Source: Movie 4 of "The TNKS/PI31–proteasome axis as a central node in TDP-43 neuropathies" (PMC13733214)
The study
The authors ask how disease-linked TDP-43 affects the proteasome in cell lines, mouse primary neurons and Prp-TDP-43 A315T transgenic mice (an ALS model). In part of it they film proteasomes in live neurons, with or without XAV939, a drug that inhibits the enzyme tankyrase.

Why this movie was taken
It is one of four movies of the baseline condition, non-transgenic wild-type neurons given only DMSO (the drug vehicle), for comparison with transgenic and XAV939-treated neurons. The culture is of primary motor neurons from E12.5 mouse spinal cord, filmed live at about 6 days in vitro. Red is MV151, a cell-permeable fluorescent probe that binds the catalytic subunits of active 20S proteasomes, added at 1 µM for 1 h. There is one panel and no second marker. The paper gives 0.5 s per frame, which fits the 361 frames and the printed clock, 0:00 to 3:00 (read as min:s). Scale bar 15 µm.

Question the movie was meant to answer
Where is the labelled proteasome signal in the neuron, and do spots of it move along the axon, in which direction and how far?

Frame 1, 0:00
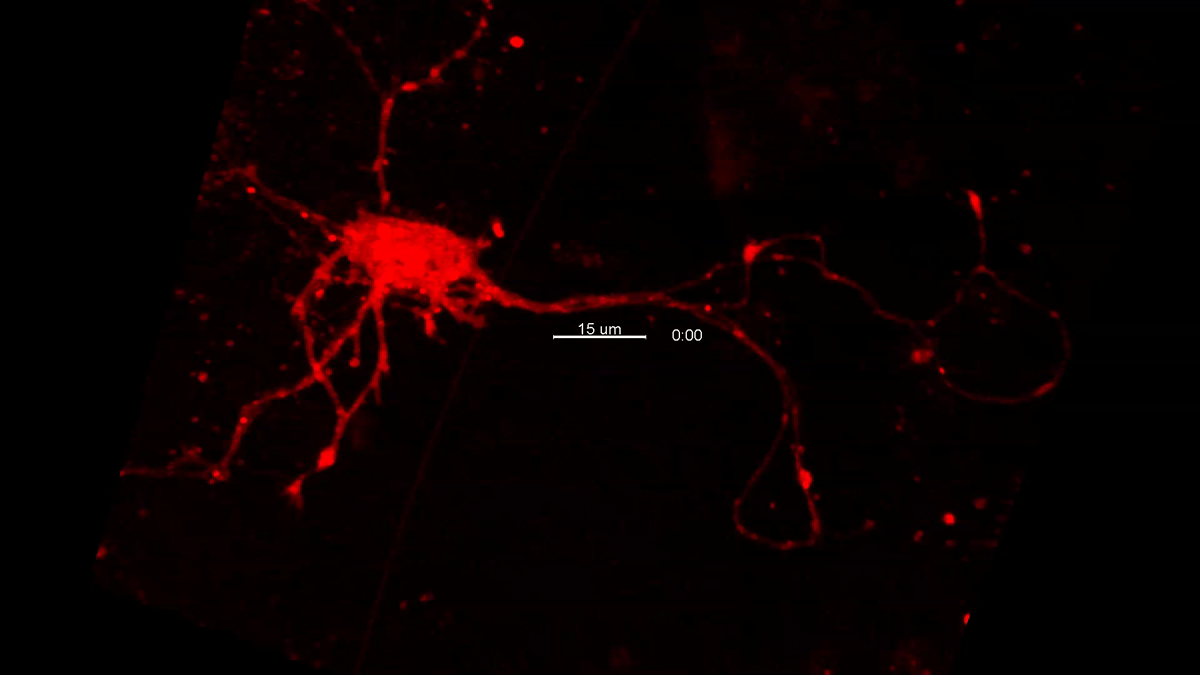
This motor neuron keeps its protein-degrading machinery in the cell body and throughout its neurites. The 20S proteasome core cuts up proteins, mostly ubiquitin-tagged ones delivered by regulatory caps. MV151 binds its active catalytic sites covalently, so the signal reports cores that were active during labelling; because the probe occupies those sites, it also inhibits them, and they may not be working normally now.

Distant branches need a supply of proteasomes, by diffusion, slow transport or motors on microtubules. In other work, PI31 couples proteasomes to dynein light chains for axonal transport, and tankyrase binds and modifies PI31. This vehicle-treated wild-type cell gives the baseline for asking whether TDP-43 A315T or XAV939 alters that movement.

At the start, labelled proteasomes are densest in the soma, too bright there to separate nucleus from cytoplasm. Several tapering, branched processes, probably dendrites, leave the soma. One long process, probably the axon although nothing marks it as such, divides into thin, looping branches. Its continuous faint label suggests a dispersed pool, while brighter puncta and swellings could be proteasome clusters, cargo on vesicles, or simply thicker stretches of neurite. A single frame cannot show which are mobile; toward the soma would be retrograde, away from it anterograde.

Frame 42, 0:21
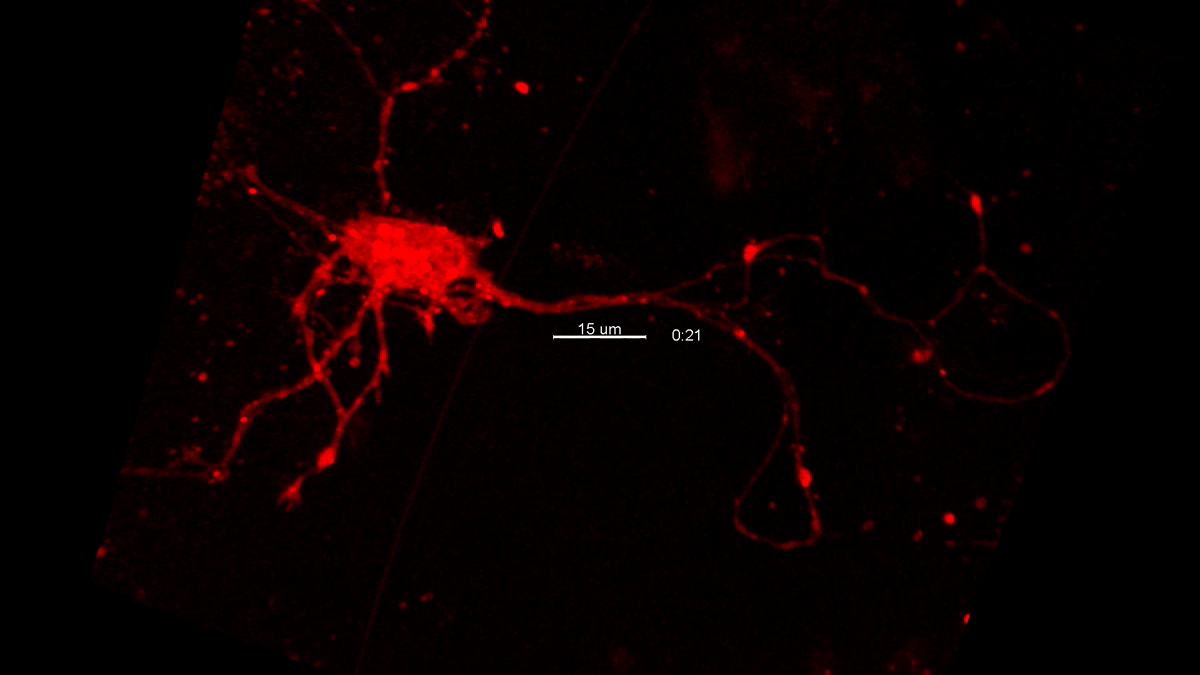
Labelled cargoes are already travelling along both presumed axonal branches, in both directions, while most label stays put. In the upper branch, an elongated punctum starts just beyond the large swelling and moves about 15 µm away from the soma, averaging 0.7 µm/s with a slow stretch around 0:05–0:10, where two strands join. As it leaves that junction a fainter punctum separates from it and heads toward the soma, covering 6–7 µm between 0:13 and 0:21. In the lower branch, a third moves 5–6 µm outward by 0:10, then stops beside a stationary bright spot. Sustained opposite runs in one branch fit microtubule motors rather than diffusion or bulk flow.

In the slender process on the far side of the soma, a punctum runs about 10 µm outward in 10 s, fastest at the start (about 1.4 µm/s), and ends beside a brighter spot. Free proteasome clusters cannot be told from proteasomes on or inside vesicles.

Beside the axon base, a fringe opens into a rounded, ruffled veil, and one neurite tip splays into fingers, probably through actin remodelling.

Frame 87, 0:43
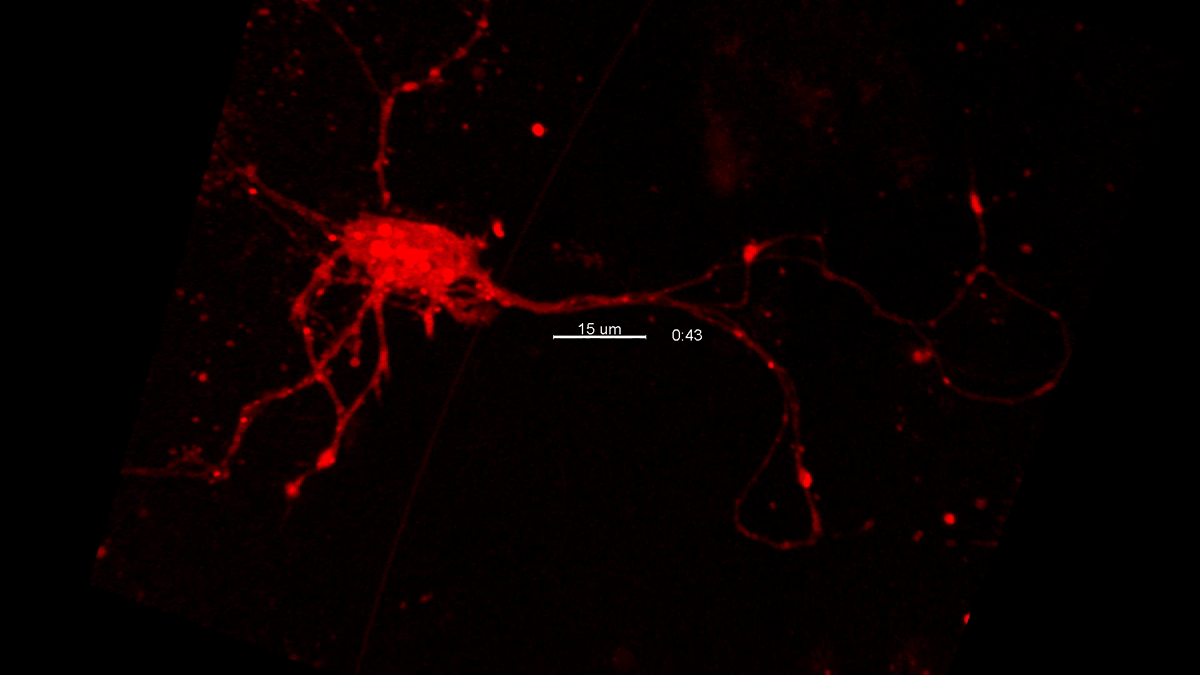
Labelled cargo clearly moves both ways along this presumed axon. The upper-branch punctum goes another 22–23 µm outward, enters the far loop by its short near arc at about 0:35 and approaches the next junction by 0:43 (about 1 µm/s). The soma-ward punctum passes the large swelling and covers about 20 µm, almost reaching the axon's branch point, at a similar speed. If axonal microtubules here point plus-end-out, as is usual, kinesin probably carries the first and dynein the second. In the lower branch, the parked punctum leaves its stationary neighbour at 0:21 and creeps about 7 µm outward at 0.3 µm/s, while a fainter one moves about 12 µm ahead of it between 0:27 and 0:38, above 1 µm/s. Such different speeds on one branch suggest different motor teams or drag.

In the curved neurite, probably a dendrite, a punctum leaves a crossing at about 0:30 and moves 5 µm toward the soma (0.4 µm/s); mixed microtubule polarity there hides which motor acts. The large swellings stay in place.

The splayed tip draws its fingers into a compact knob and the veil spreads into a thinner sheet.

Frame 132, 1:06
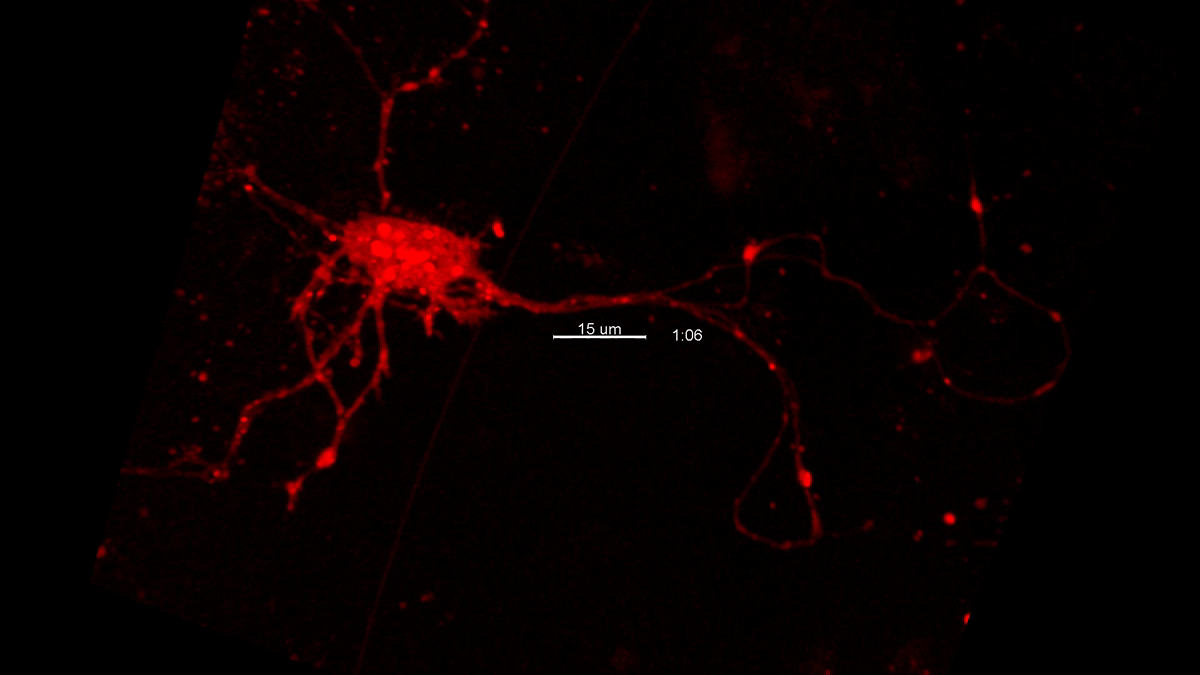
The long-range cargo of the upper branch keeps going round the far loop. Its punctum passes the far junction at about 0:47 and moves along the loop's outer side, about 17 µm in this interval, before pausing at a small swelling from about 1:02. The soma-ward punctum enters the axon shaft at about 0:50 and can no longer be separated from brighter spots there. Just beyond the axon's branch point, another punctum runs 6–7 µm outward between 0:57 and 1:01, then turns and comes back about 5 µm. A reversal within seconds suggests that one cargo can carry opposing motors. The lower-branch punctum stays parked from about 0:45, and the large swellings hold position.

In the curved neurite, the inward cargo covers another 7 µm and stops at about 0:58 beside a second spot, where detachment, an opposing motor or tethering could hold it.

The veil beside the axon base retracts around an open gap. Rounded bright bodies stand out in the soma as its surrounding signal fades; neurites fade too, so bleaching of the diffuse label probably unmasks them.

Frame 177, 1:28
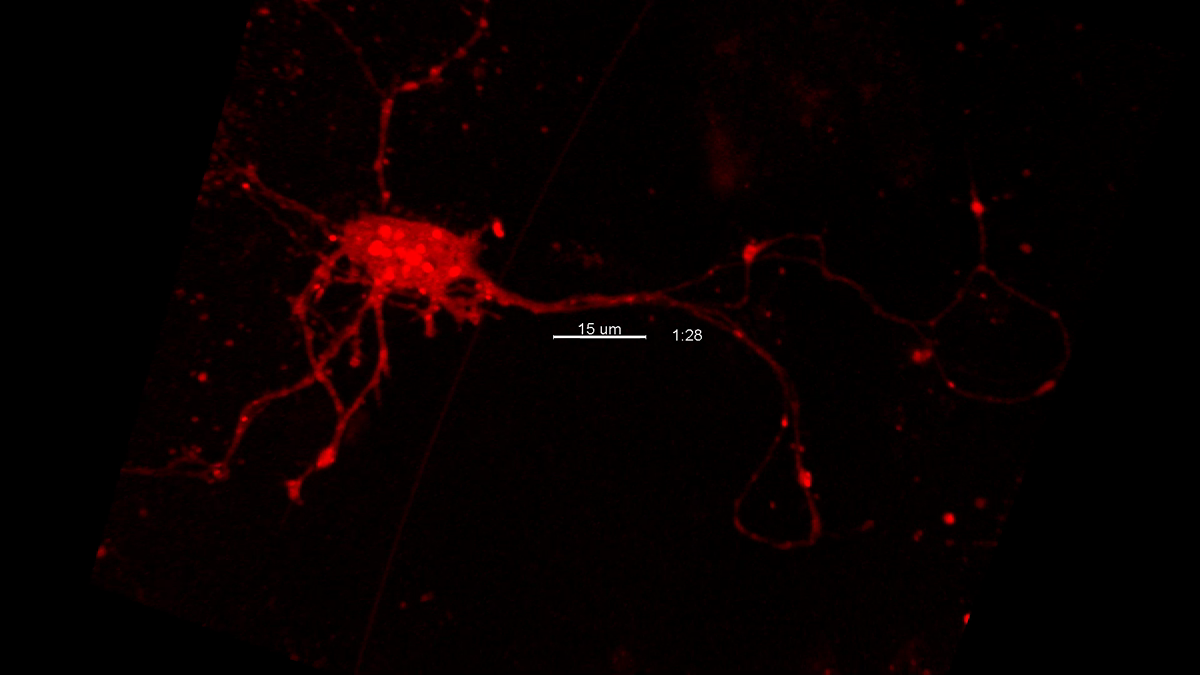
Two axonal cargoes now run and then pause. The lower-branch punctum, parked since about 0:45, covers about 8 µm outward between 1:06 and 1:17, roughly 0.7 µm/s, then slows and stops by about 1:21 near the fork into the terminal loop. In the far loop, the upper-branch cargo leaves its small swelling at about 1:08, moves about 12 µm farther round at roughly 1 µm/s, and settles on an elongated swelling from 1:20. Both stops lie at a swelling or a fork, where a track change, opposing motors or tethering might hold cargo. The large swelling beside the lower loop stays put. The reversed punctum near the axon's branch point continues back into the shaft by about 1:15.

In the slender process on the far side of the soma, a faint punctum runs about 15 µm outward between 1:05 and 1:21. In the curved neurite, the paired spots hold until about 1:24; then the stalled one moves 2–3 µm toward the soma and meets its neighbour by 1:28, so the stall was a pause.

The veil breaks into finger-like projections, probably as actin bundles outlast the membrane between them.

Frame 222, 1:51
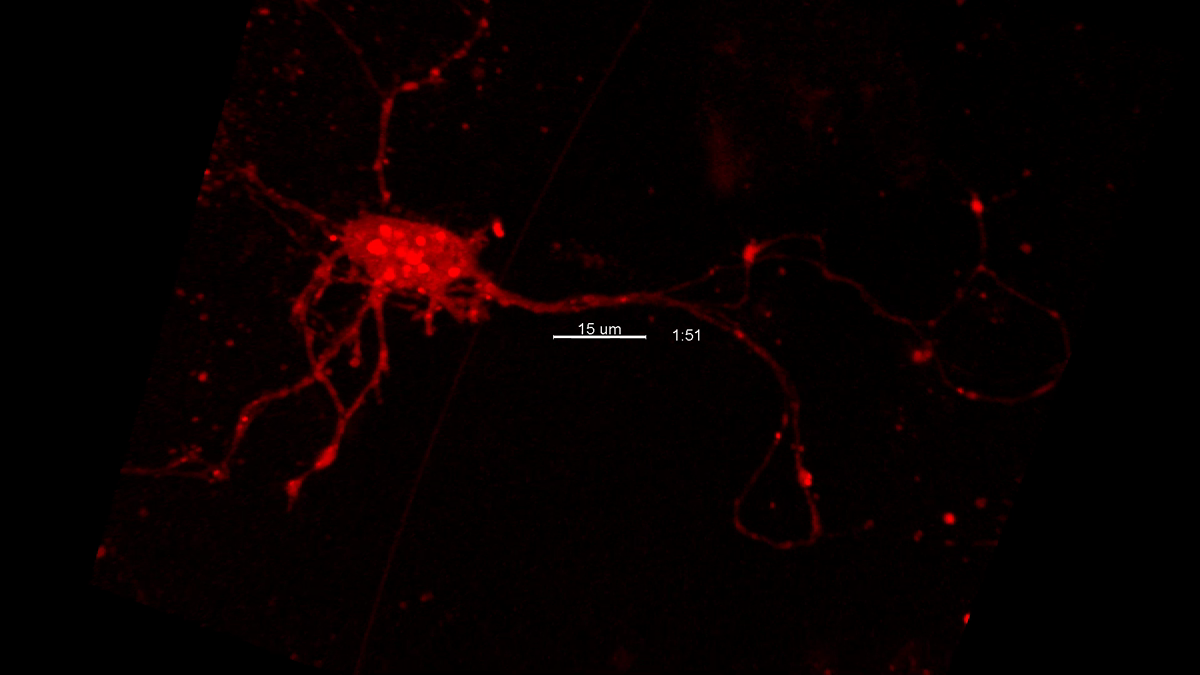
Two cargoes converge on the same stretch of the far loop. The upper-branch cargo leaves the elongated swelling at about 1:30, so that swelling dims, and travels about 13 µm along the lower side toward the loop's entrance. A small bright spot comes the other way, sliding 2–3 µm away from the entrance, and by 1:51 the two nearly touch. Opposite motion on one branch could mean opposing motors on shared microtubules, or two neurites lying side by side.

In the lower branch, the cargo parked at the fork starts moving again. Its punctum holds until about 1:32, moves 2–3 µm into the near arm of the terminal loop by 1:39 (roughly 0.3–0.4 µm/s), and stays there, while the large swelling beside it does not move.

In the curved neurite, the moving spot passes its neighbour at about 1:31 and is lost in the brighter stretch nearer the soma; the neighbour remains, though fainter.

The fingers beside the axon base shorten into a blunter fringe, consistent with actin bundles retracting. The rounded soma bodies keep their places, suggesting stable compartments or clusters rather than rapidly trafficked cargo.

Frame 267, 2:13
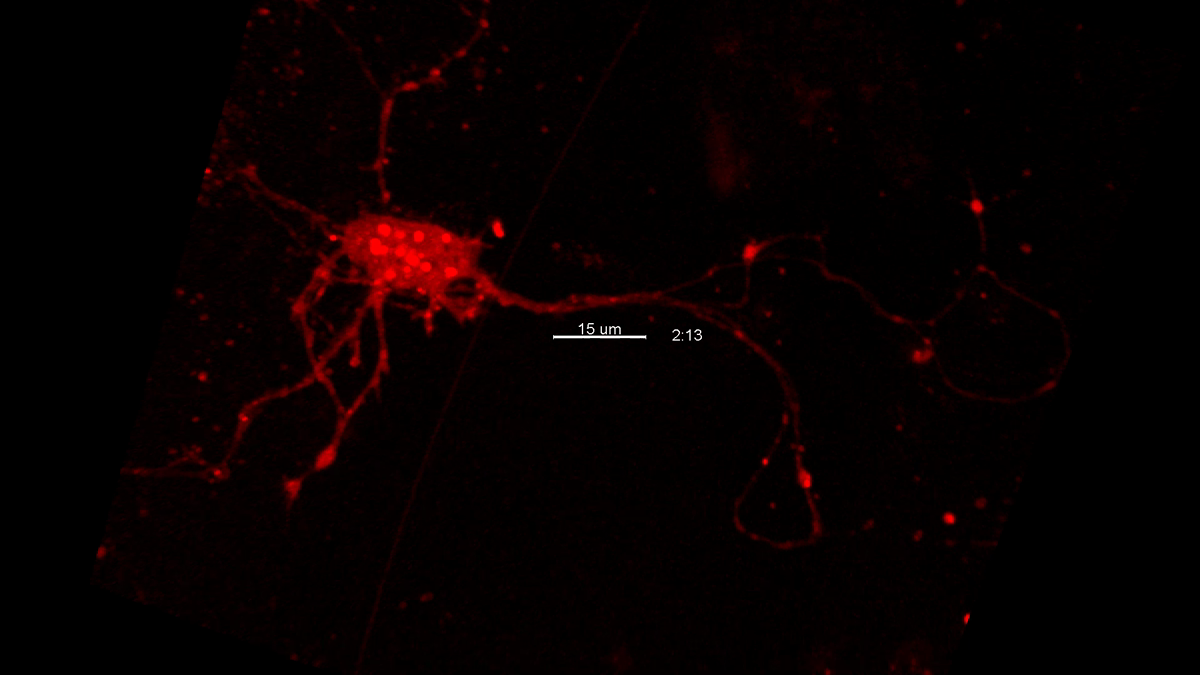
The far-loop cargo completes its circuit and turns back onto the upper branch toward the soma. It meets the small spot at about 1:52, and the merged signal travels 8–9 µm to the swelling at the loop's entrance by 2:04. By 2:08 two spots separate there: one stays beside the swelling, and the other moves about 6 µm along the upper branch by 2:13. If this is the original cargo, it has travelled about 90 µm round since 0:00, averaging 0.7 µm/s. It now approaches the soma, but dynein need not have taken over: if the axon curls back along itself, continued outward transport along that fibre would look the same.

In the axon shaft, another punctum starts near the base at about 1:59 and moves about 9 µm outward. In the lower branch, the cargo holds until about 1:54, moves 2–3 µm by 1:58, rests for about 10 s, then gains 1–2 µm, probably by kinesin with intermittent tethering.

The fringe at the axon base keeps a rounded gap, and the soma bodies stay largely in place.

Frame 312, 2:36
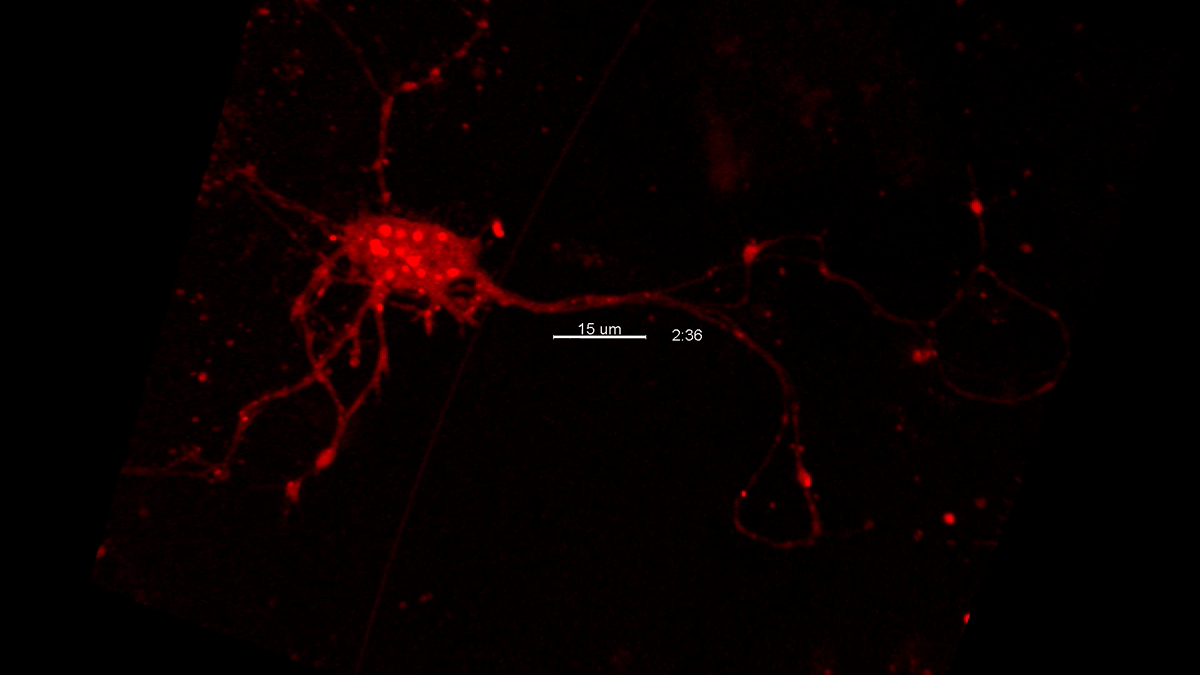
Three axonal cargoes advance and then stop. The cargo returning along the upper branch covers 14–15 µm toward the soma by about 2:31, roughly 0.8 µm/s, and parks where the branch's straight and arched strands join. In the shaft, the outward punctum covers about 12 µm by 2:23, just over 1 µm/s, and stops at the axon's branch point. Traffic thus runs both toward and away from the soma, and junctions again coincide with pauses, as if cargo must be sorted between tracks there.

In the lower branch, the cargo moves 3–4 µm along the near arm of the terminal loop by 2:17 (nearly 1 µm/s), pauses until about 2:21, gains roughly 2 µm by 2:24, then sits at the outer bend. It has gone about 23 µm since 1:06 with no clear reversal, which favours processive transport, most likely by kinesin, although polarity within the loop is unknown. The large swelling beside it does not move.

In the curved neurite, the stationary spot persists near the upper bend and another is bright nearer the soma. The fringe at the axon base keeps its gap, and the soma bodies shift only slightly.

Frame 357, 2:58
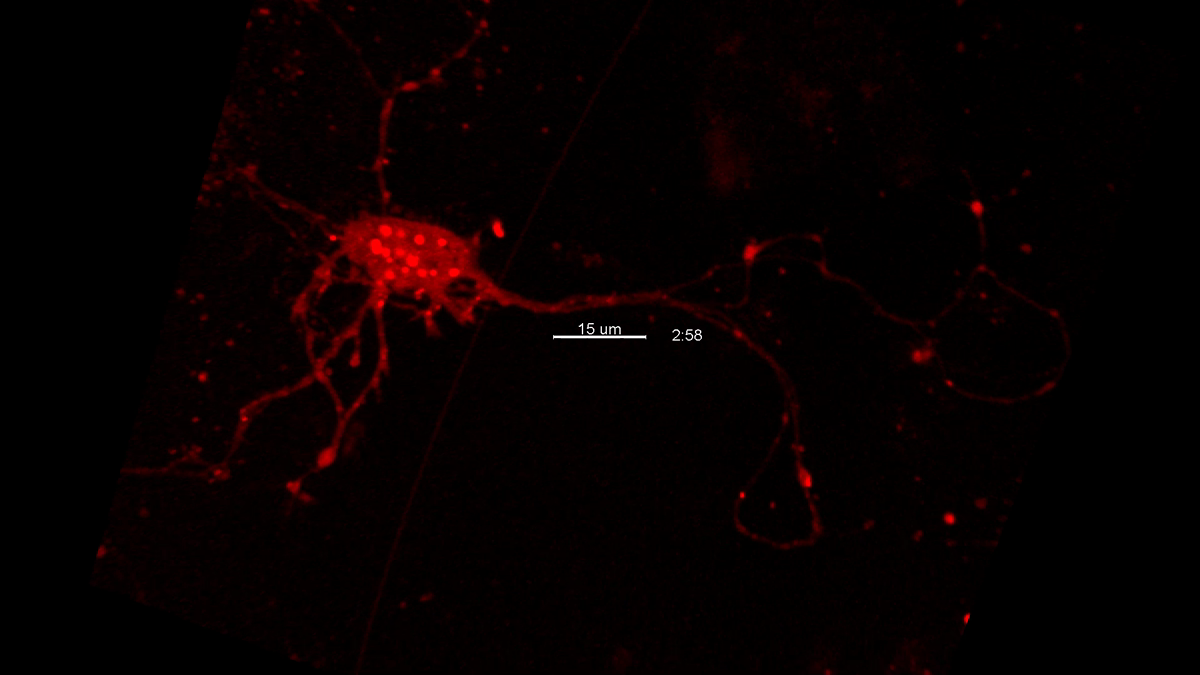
Paused cargoes restart at two junctions. In the far loop, the small spot left beside the entrance swelling moves back out along the lower side, about 5 µm between 2:45 and 2:54, then stops. Where the upper branch's strands join, the parked cargo stretches at about 2:48, and a part of its signal moves about 5 µm into the arched strand by 2:58, leaving dimmer label behind. This might be one elongated cargo dividing or two that had rested together. The shaft punctum creeps about 3 µm past the axon's branch point. The lower-branch cargo instead stays at the loop's outer bend, gaining at most 1 µm in 34 s since 2:24; tethering, a track end or balanced motors could hold it.

The spur below the soma widens into a small fan, and the neurite knob throws out a side process, probably through renewed actin protrusion. The fringe and soma bodies rearrange only slightly.

Over nearly three minutes, this wild-type neuron has shown mostly stationary label, with a small set of cargoes making runs, pauses and at least one reversal, in both directions along the presumed axon.

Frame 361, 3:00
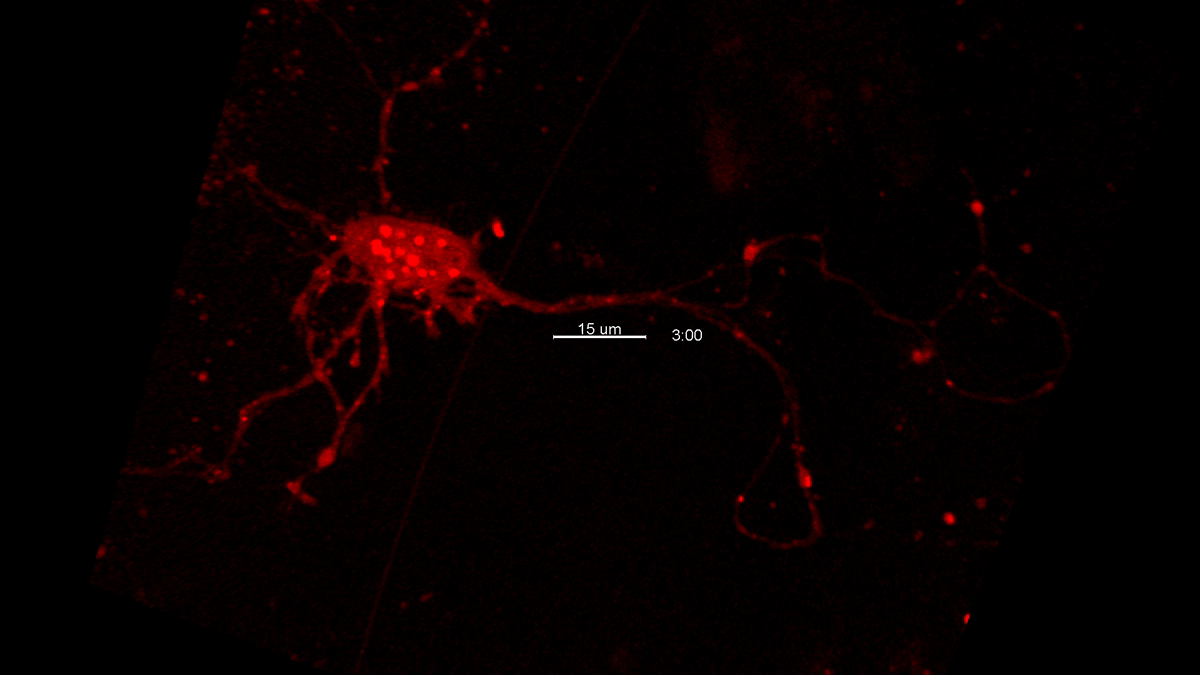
Nothing substantial changes in these last two seconds. The cargo at the outer bend of the lower axonal loop shifts by perhaps half a micrometre farther along the branch, too little to call a renewed run. The neighbouring swelling, the far-loop spots, the rounded soma bodies and the actin-rich edges hold their shapes and places.

As a baseline, this wild-type neuron keeps most MV151-labelled signal in the soma and in nearly stationary neurite pools, while a small minority moves at about 0.3–1.4 µm/s. The longest-followed cargo went about 90 µm out and round the far loop in 124 s, then some 20 µm or more back along the upper branch. Another went outward about 35 µm in the lower branch, and a third ran about 30 µm toward the soma. Both directions are therefore clear relative to the soma, although looping fibres leave the motors uncertain. One cell over three minutes cannot set a normal rate or show whether PI31 or tankyrase controls these runs, and the label cannot separate free proteasomes from vesicle-associated ones. Those questions need the other cells and the A315T and XAV939 comparisons.

